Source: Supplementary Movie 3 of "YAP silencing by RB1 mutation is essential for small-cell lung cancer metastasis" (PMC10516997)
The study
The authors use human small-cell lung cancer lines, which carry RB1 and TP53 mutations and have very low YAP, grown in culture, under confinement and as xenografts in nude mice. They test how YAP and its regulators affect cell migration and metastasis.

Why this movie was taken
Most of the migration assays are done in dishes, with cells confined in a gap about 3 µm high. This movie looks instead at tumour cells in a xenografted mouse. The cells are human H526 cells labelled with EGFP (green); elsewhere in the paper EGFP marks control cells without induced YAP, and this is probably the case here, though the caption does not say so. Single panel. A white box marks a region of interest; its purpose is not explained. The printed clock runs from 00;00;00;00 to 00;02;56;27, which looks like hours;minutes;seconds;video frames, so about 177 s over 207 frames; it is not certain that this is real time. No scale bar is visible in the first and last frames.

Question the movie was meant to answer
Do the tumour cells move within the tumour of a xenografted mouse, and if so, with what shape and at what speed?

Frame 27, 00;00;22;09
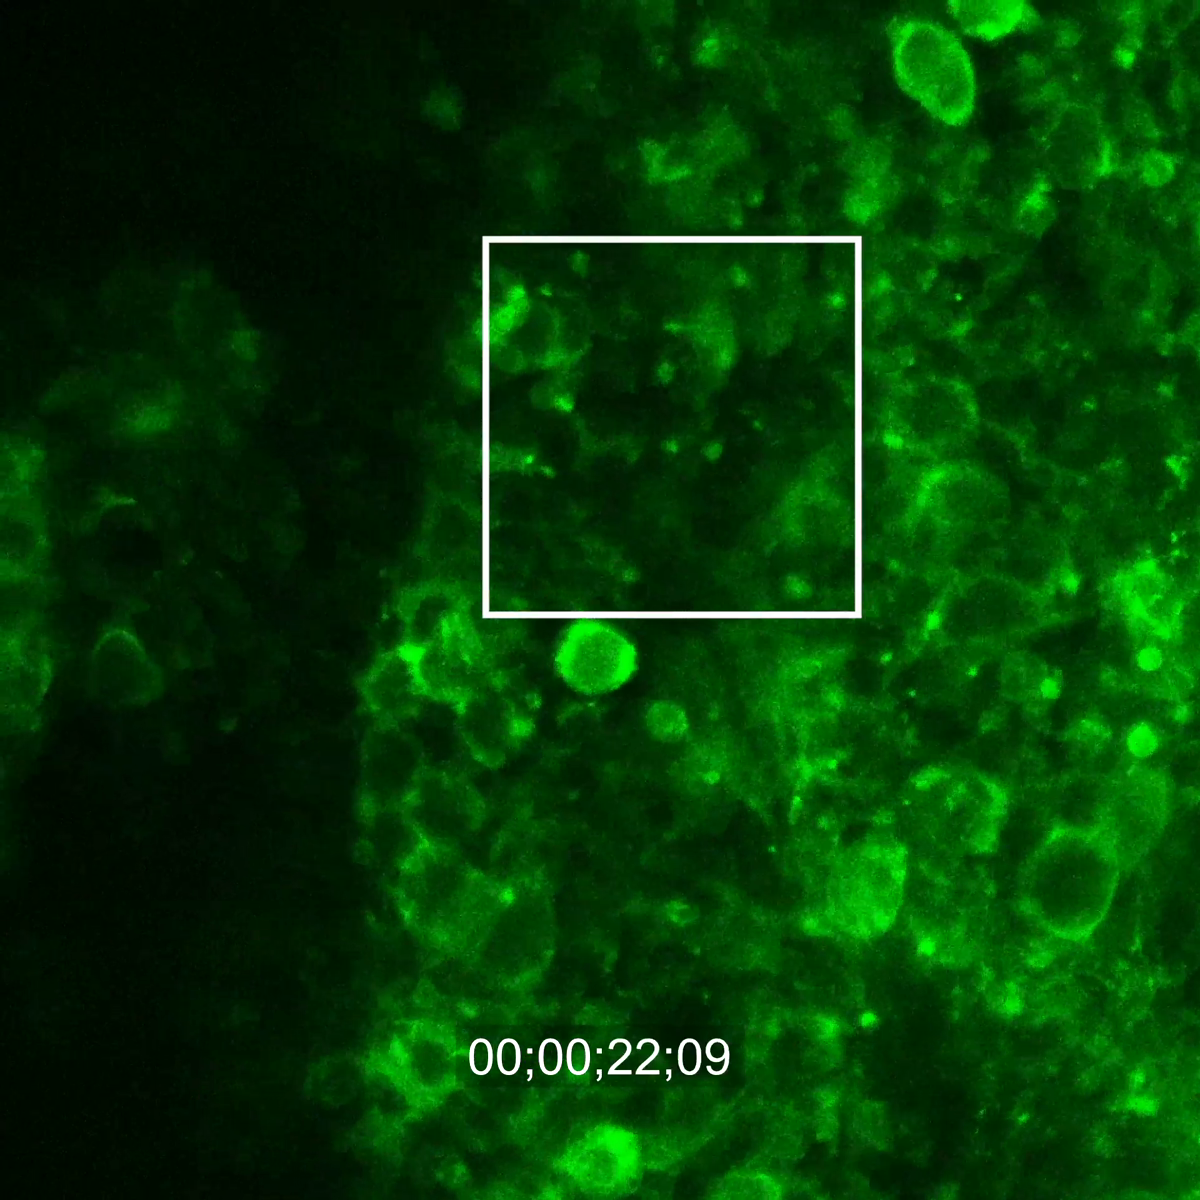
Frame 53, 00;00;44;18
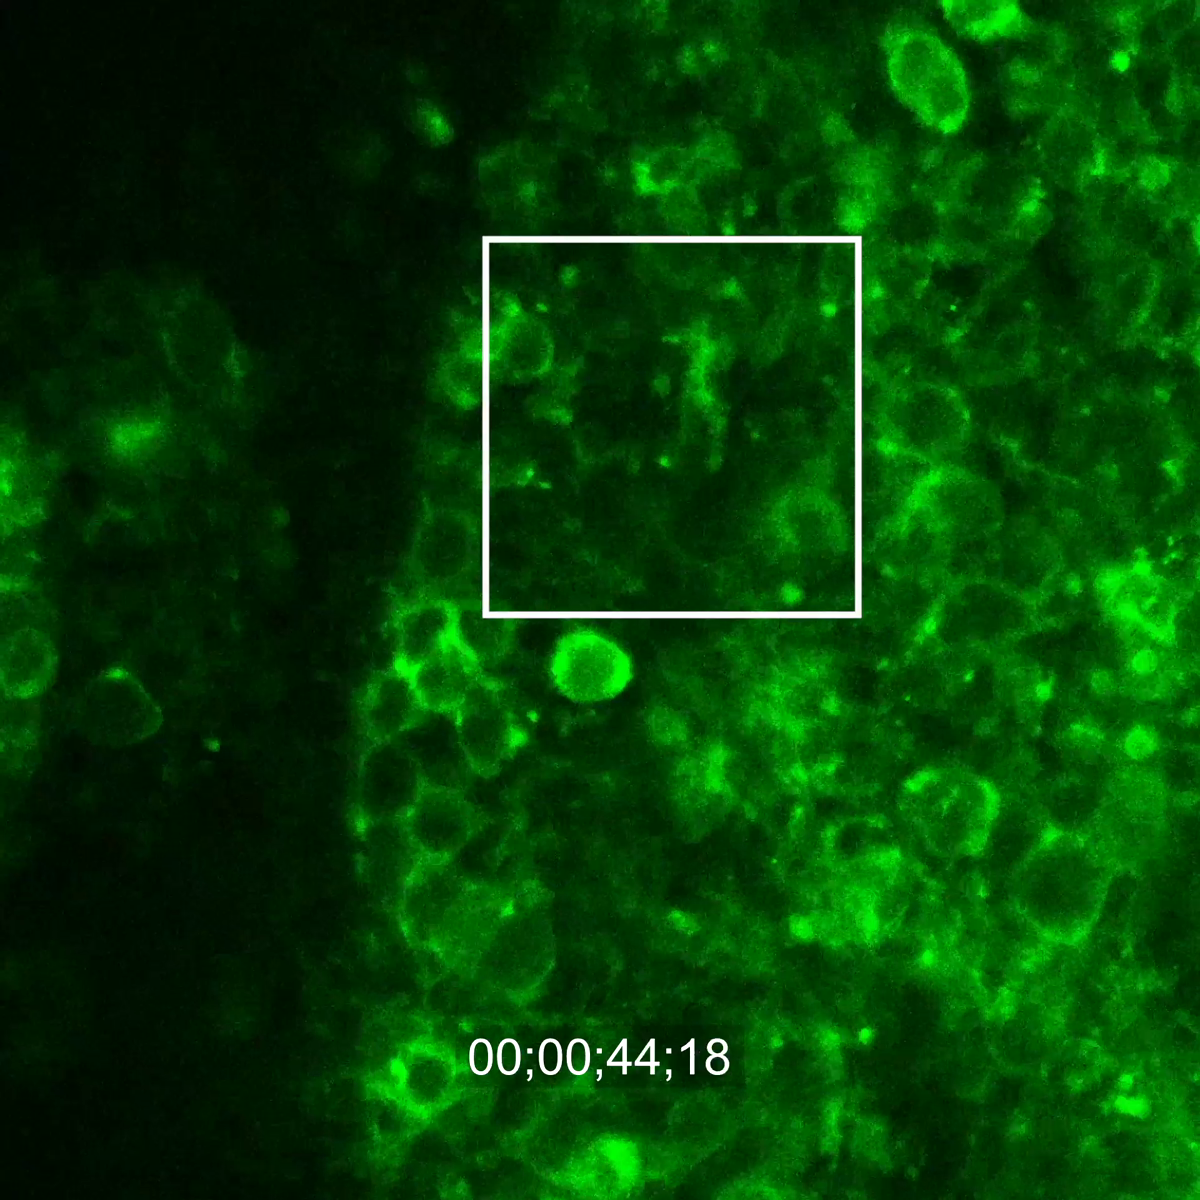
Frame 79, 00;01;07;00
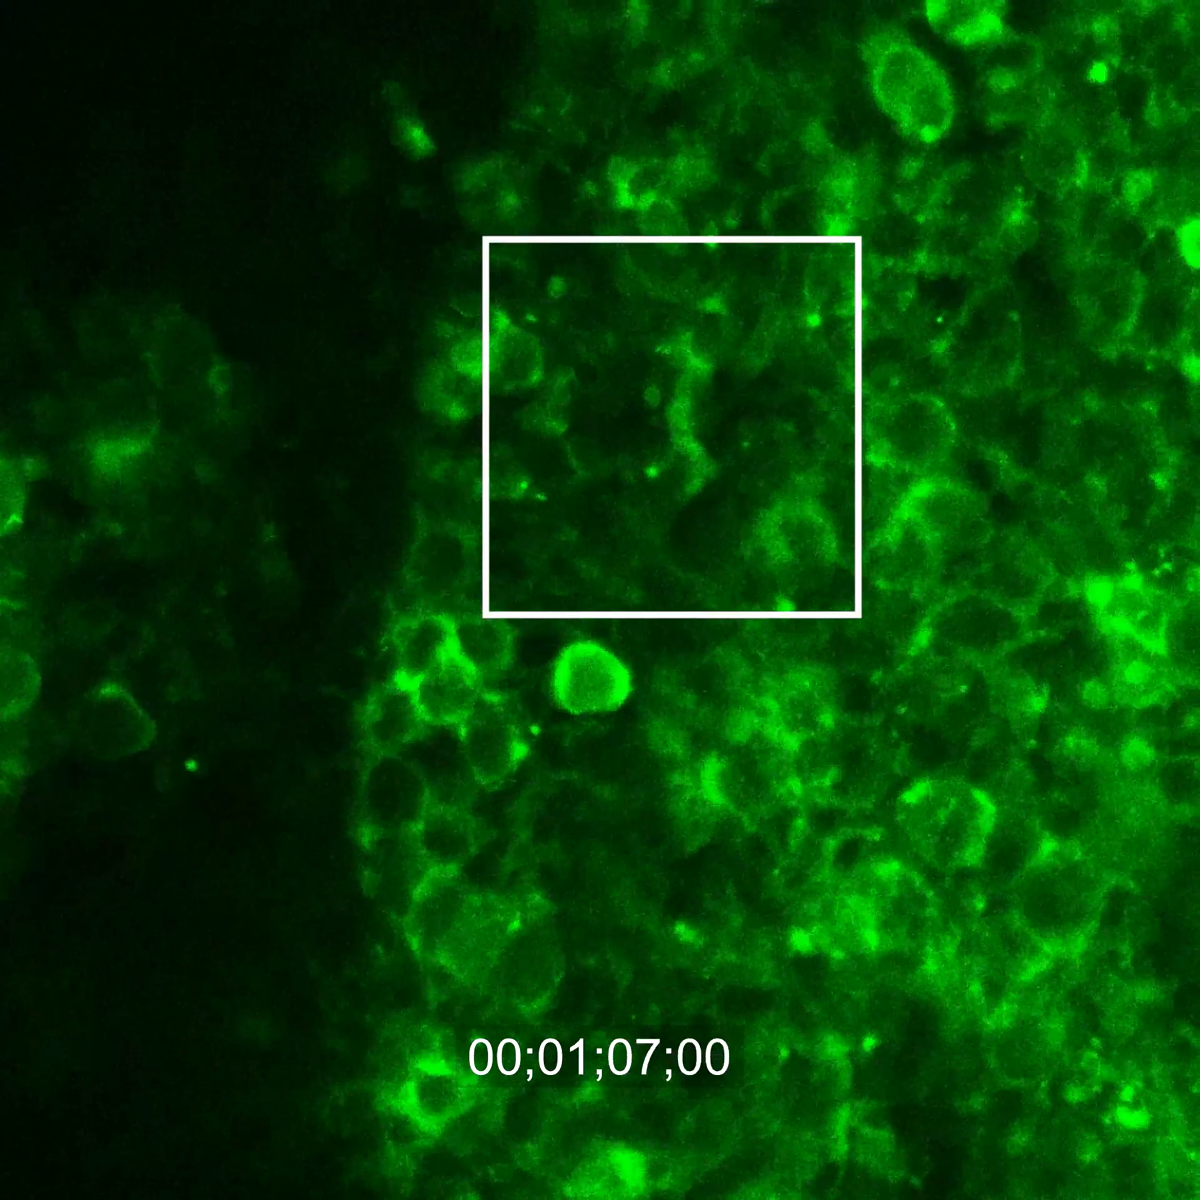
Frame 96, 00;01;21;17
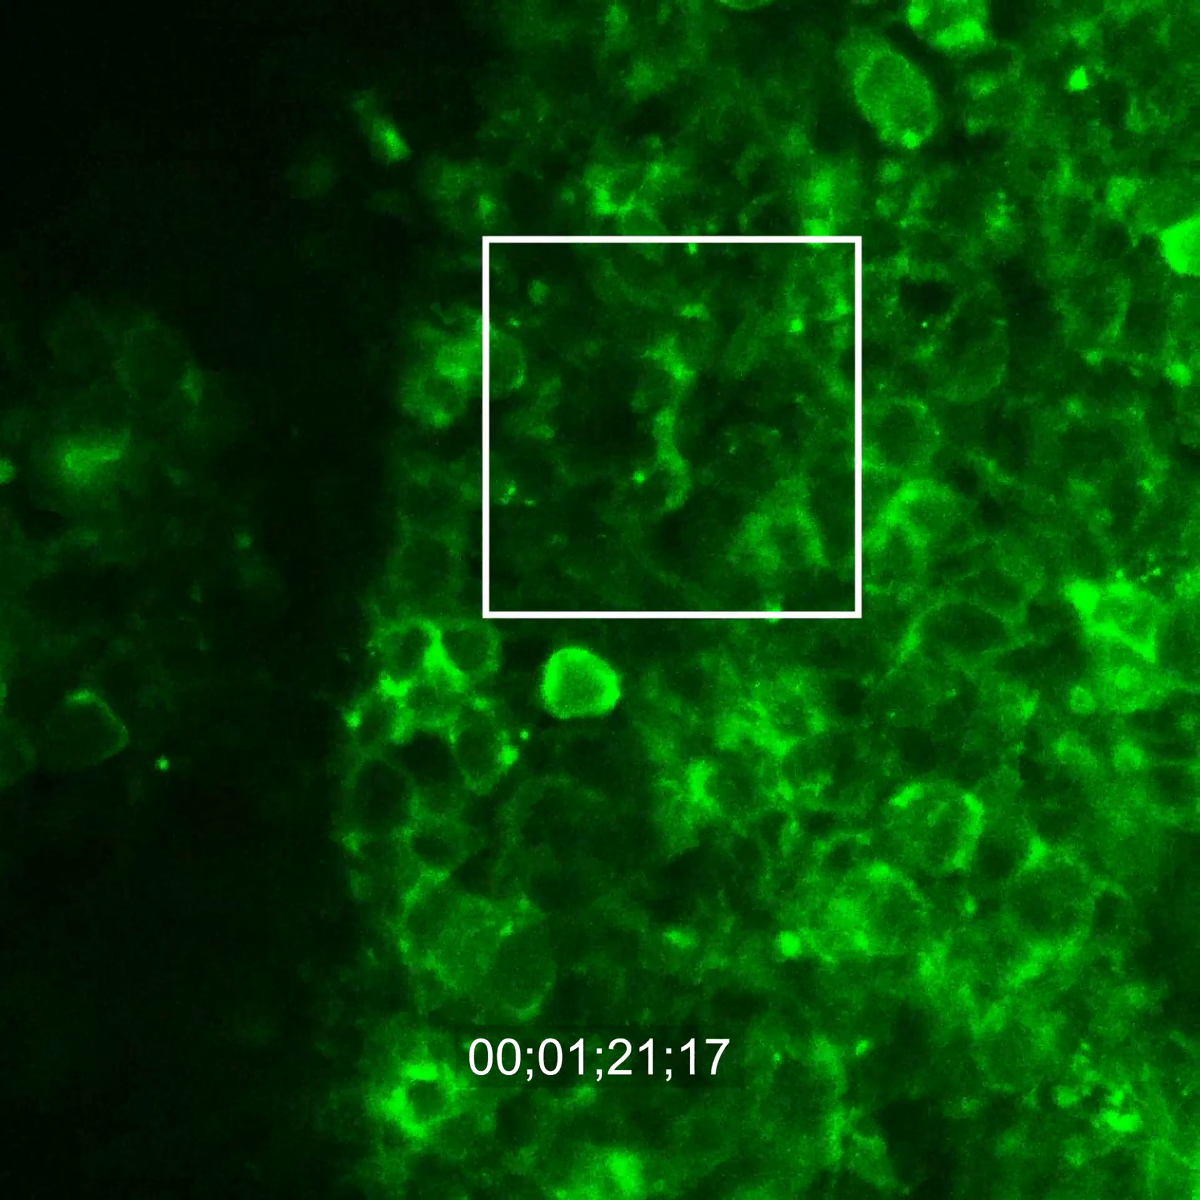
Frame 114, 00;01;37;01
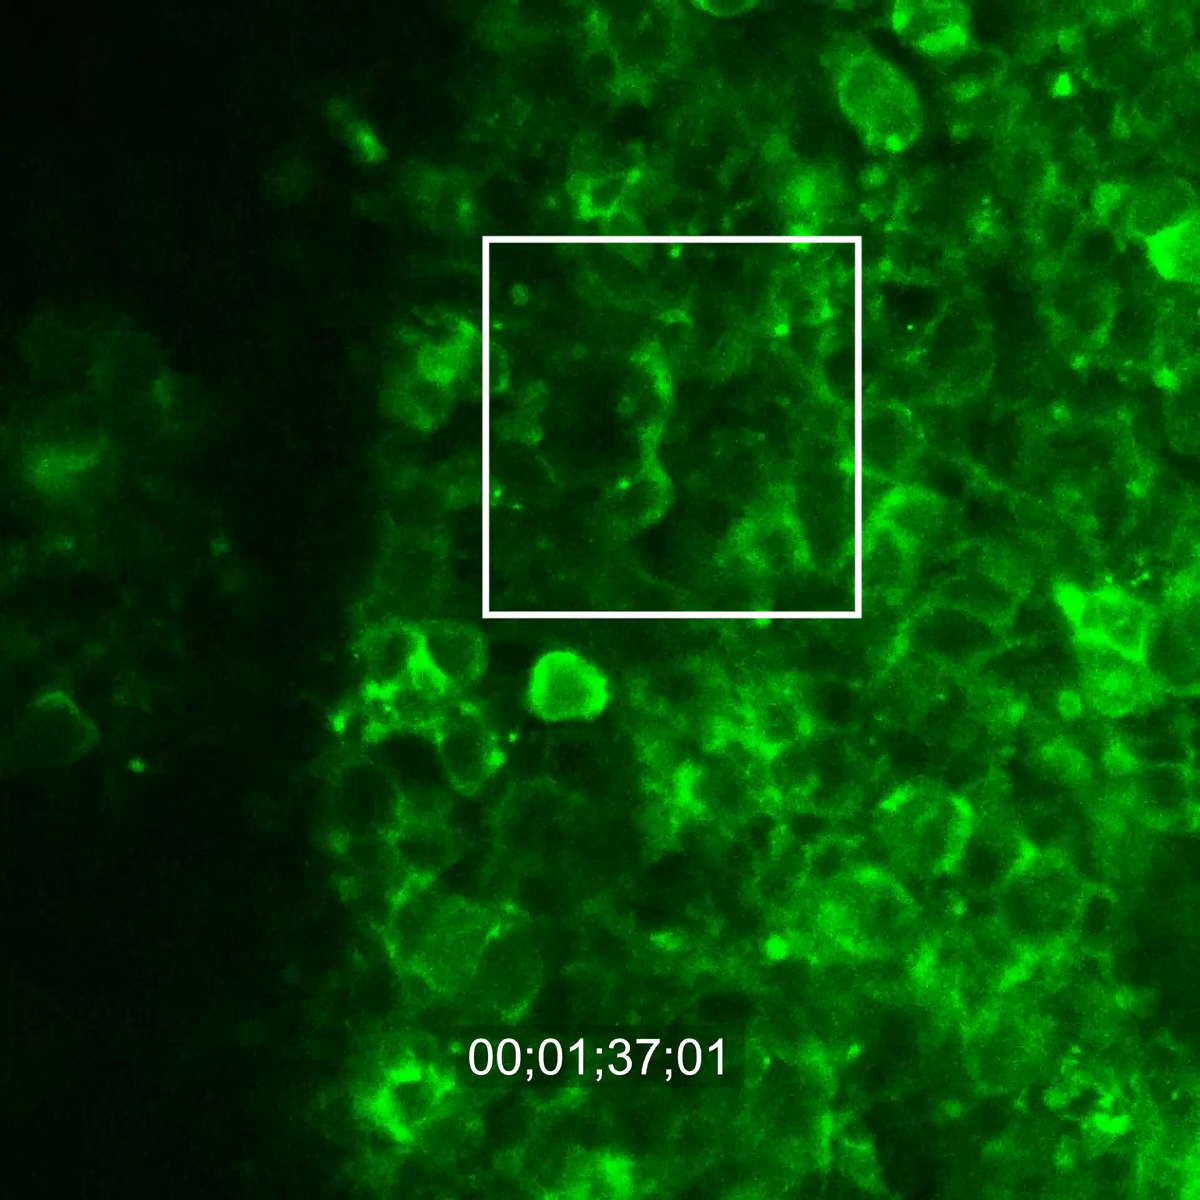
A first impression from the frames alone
The strand redistributes its mass end to end: a broad upper mass and thin tip become a tapered upper tail joined to a ring-shaped, cell-sized body. Seen: around frames 53-65 the upper part is the bulkiest. By frames 159-207 the upper part is a thin tapering column and the bulk is a ring with a dark centre at the lower end, while the upper tip barely moves with the tissue. Inference: in a confined cell, nucleus and cytoplasm could pass forward through a gap and leave a stuck rear tail, so the body would translocate although the rear never follows. The dark centre would then be the nucleus arriving at the front. Alternatives: the foot wraps around a neighbour (an early engulfing or cell-in-cell contact), or a separate ring cell comes into focus and touches a process. The far side of the ring brightened before the limb reached it, which favours the alternatives and keeps the score moderate.

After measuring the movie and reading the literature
Tumour strand thins and curls into a loop
In one strand in one live-tumour movie, the top thins while the lower end sweeps part-way around a dark spot and meets a bright dot and a separate brightening patch; no cell nucleus is seen sliding to the front, but a single optical plane cannot exclude it.

What cannot be tested comes first. This is one strand in one movie, in one optical plane, with no nuclear or membrane marker. Whether the strand, bead and patch are one cell, and whether a nucleus moves, is untested.

The shape change is there. The upper strand narrows from about 32 to 19 px between frames 60 and 115 and stays thin; by the end a tapered column joins a ring with a dark centre. The first reader asked if a cell body and nucleus had passed forward, leaving a tail.

Several measurements speak against that. The ring has three parts: a bead visible by frame 30; the limb, whose edge advances in order through about 90 degrees over frames 78-134; and a patch that brightens in a fixed place, visible by frame 100 while a dimmer gap separates it from the limb. The hole, located relative to the bead, is dim before, during and after. From frame 85, 0 of 27 strand rows in each of 13 sampled frames has a dark centre between two walls, against up to 7 of 7 rows in the loop. The loop, 46-48 px, is smaller than the round cell nearby (72-75 px) and nine other outlined cells (56-90 px).

Other measurements speak for it or weaken mine. Strand and loop signal together stay nearly constant, 357 at frame 58 and 359 at frame 106, as redistribution would predict. The patch keeps brightening after contact. At frame 45, 8 of 27 strand rows do have a dark centre, and the same test found the loop in only 1 of 7 rows at frame 105. Unrelated tissue in the box brightens about 70% over frames 58-118, the whole field brightens and one cell fades, so focus or display drifts. Short-lag correlation is high after frame 60, but that is a weak guard against slow drift.

The label limits the idea too. Most cells look like rings and the paper shows LifeACT-EGFP tumours (Fig. 2e). If the reporter is cortical, brightness is not cytoplasm and a dark centre is not specifically a nucleus (inference; the caption says EGFP).

My reading (about 50%) is a thin process curving part-way around a dim neighbour or gap, with drift; drift alone is the main rival (27%), translocation about 13%. Engulfment is not shown. The paper does not describe the event in the text and figures I opened, and the one comparable tumour movie does not show it. The nearest paper opened, on leader blebs with a thin neck, covers the two-part shape but not winding. Interest is low.

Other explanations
1) Focus drift through a bent or tilted cell, little true movement: about 27%. FOR: field mean rises, oval cell fades, control strip doubles, patch brightens in place. AGAINST: from frame 60 neighbouring tissue changes slowly while the limb edge advances in order; the patch rises about ten-fold, more than the control strip's two-fold.
2) Body or nucleus translocation leaving a rear tail (first reader): about 13%. FOR: strand loss and loop gain balance over frames 58-106; final tail-plus-body shape; dark centres in some strand rows at frames 45-75. AGAINST: the hole is dim before, during and after; the ring has three parts; thinning ends before closure. A squeezed or unlabelled nucleus is not excluded.
3) Early engulfment of a neighbour: about 5%. FOR: the limb curves round a dark space. AGAINST: the far side is a bead and a patch, not one continuous wall; no uptake seen.
4) Host cell or vessel structure carrying label: about 5%; not testable.

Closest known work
Nearest opened: PMC4522647 (passages). Confined melanoma cells with a large sausage-shaped leader bleb joined by a thin neck to a spherical body. Same: two parts and a neck. Differs: in dishes, the bleb leads and generally excludes the nucleus, no winding round a hole. Left as new: only the winding of one limb in a live tumour, 1 event.
PMC10516997 (source, passages): same cell line and ameboid claim; strand and loop not described.
PMC4328143 (opened, only the abstract matched): balloon-shaped stable-bleb cells; no thin winding tail.
PMC6695441 (passages): cells engulfing necrotic neighbours, scored after fixation; end point not seen here.
PMC7490296, PMC11790904 (not opened, abstracts in search): neurons extend a process and then move the cell body; nearest known form of the proposed translocation.

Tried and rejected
Registration with a crop including the static box line biased the drift; redone inside the box and in other regions. The 20-frame correlations of a check are low on the right (0.46) and in the box (0.63) at frames 81-101; they may reflect imperfect registration or real focus change. Pairwise registration over 8 frames gave 0.96-0.99, but short lags are less sensitive to slow drift, so drift is not excluded. The fixed ring-box sum of a check was not used because the limb enters the box. The mass test is not decisive. No absolute speed or size: no scale bar, no documented interval. Oval cell diameter (47 px) unreliable. Not run: bleaching correction and z measurement, which this single-plane movie does not allow.

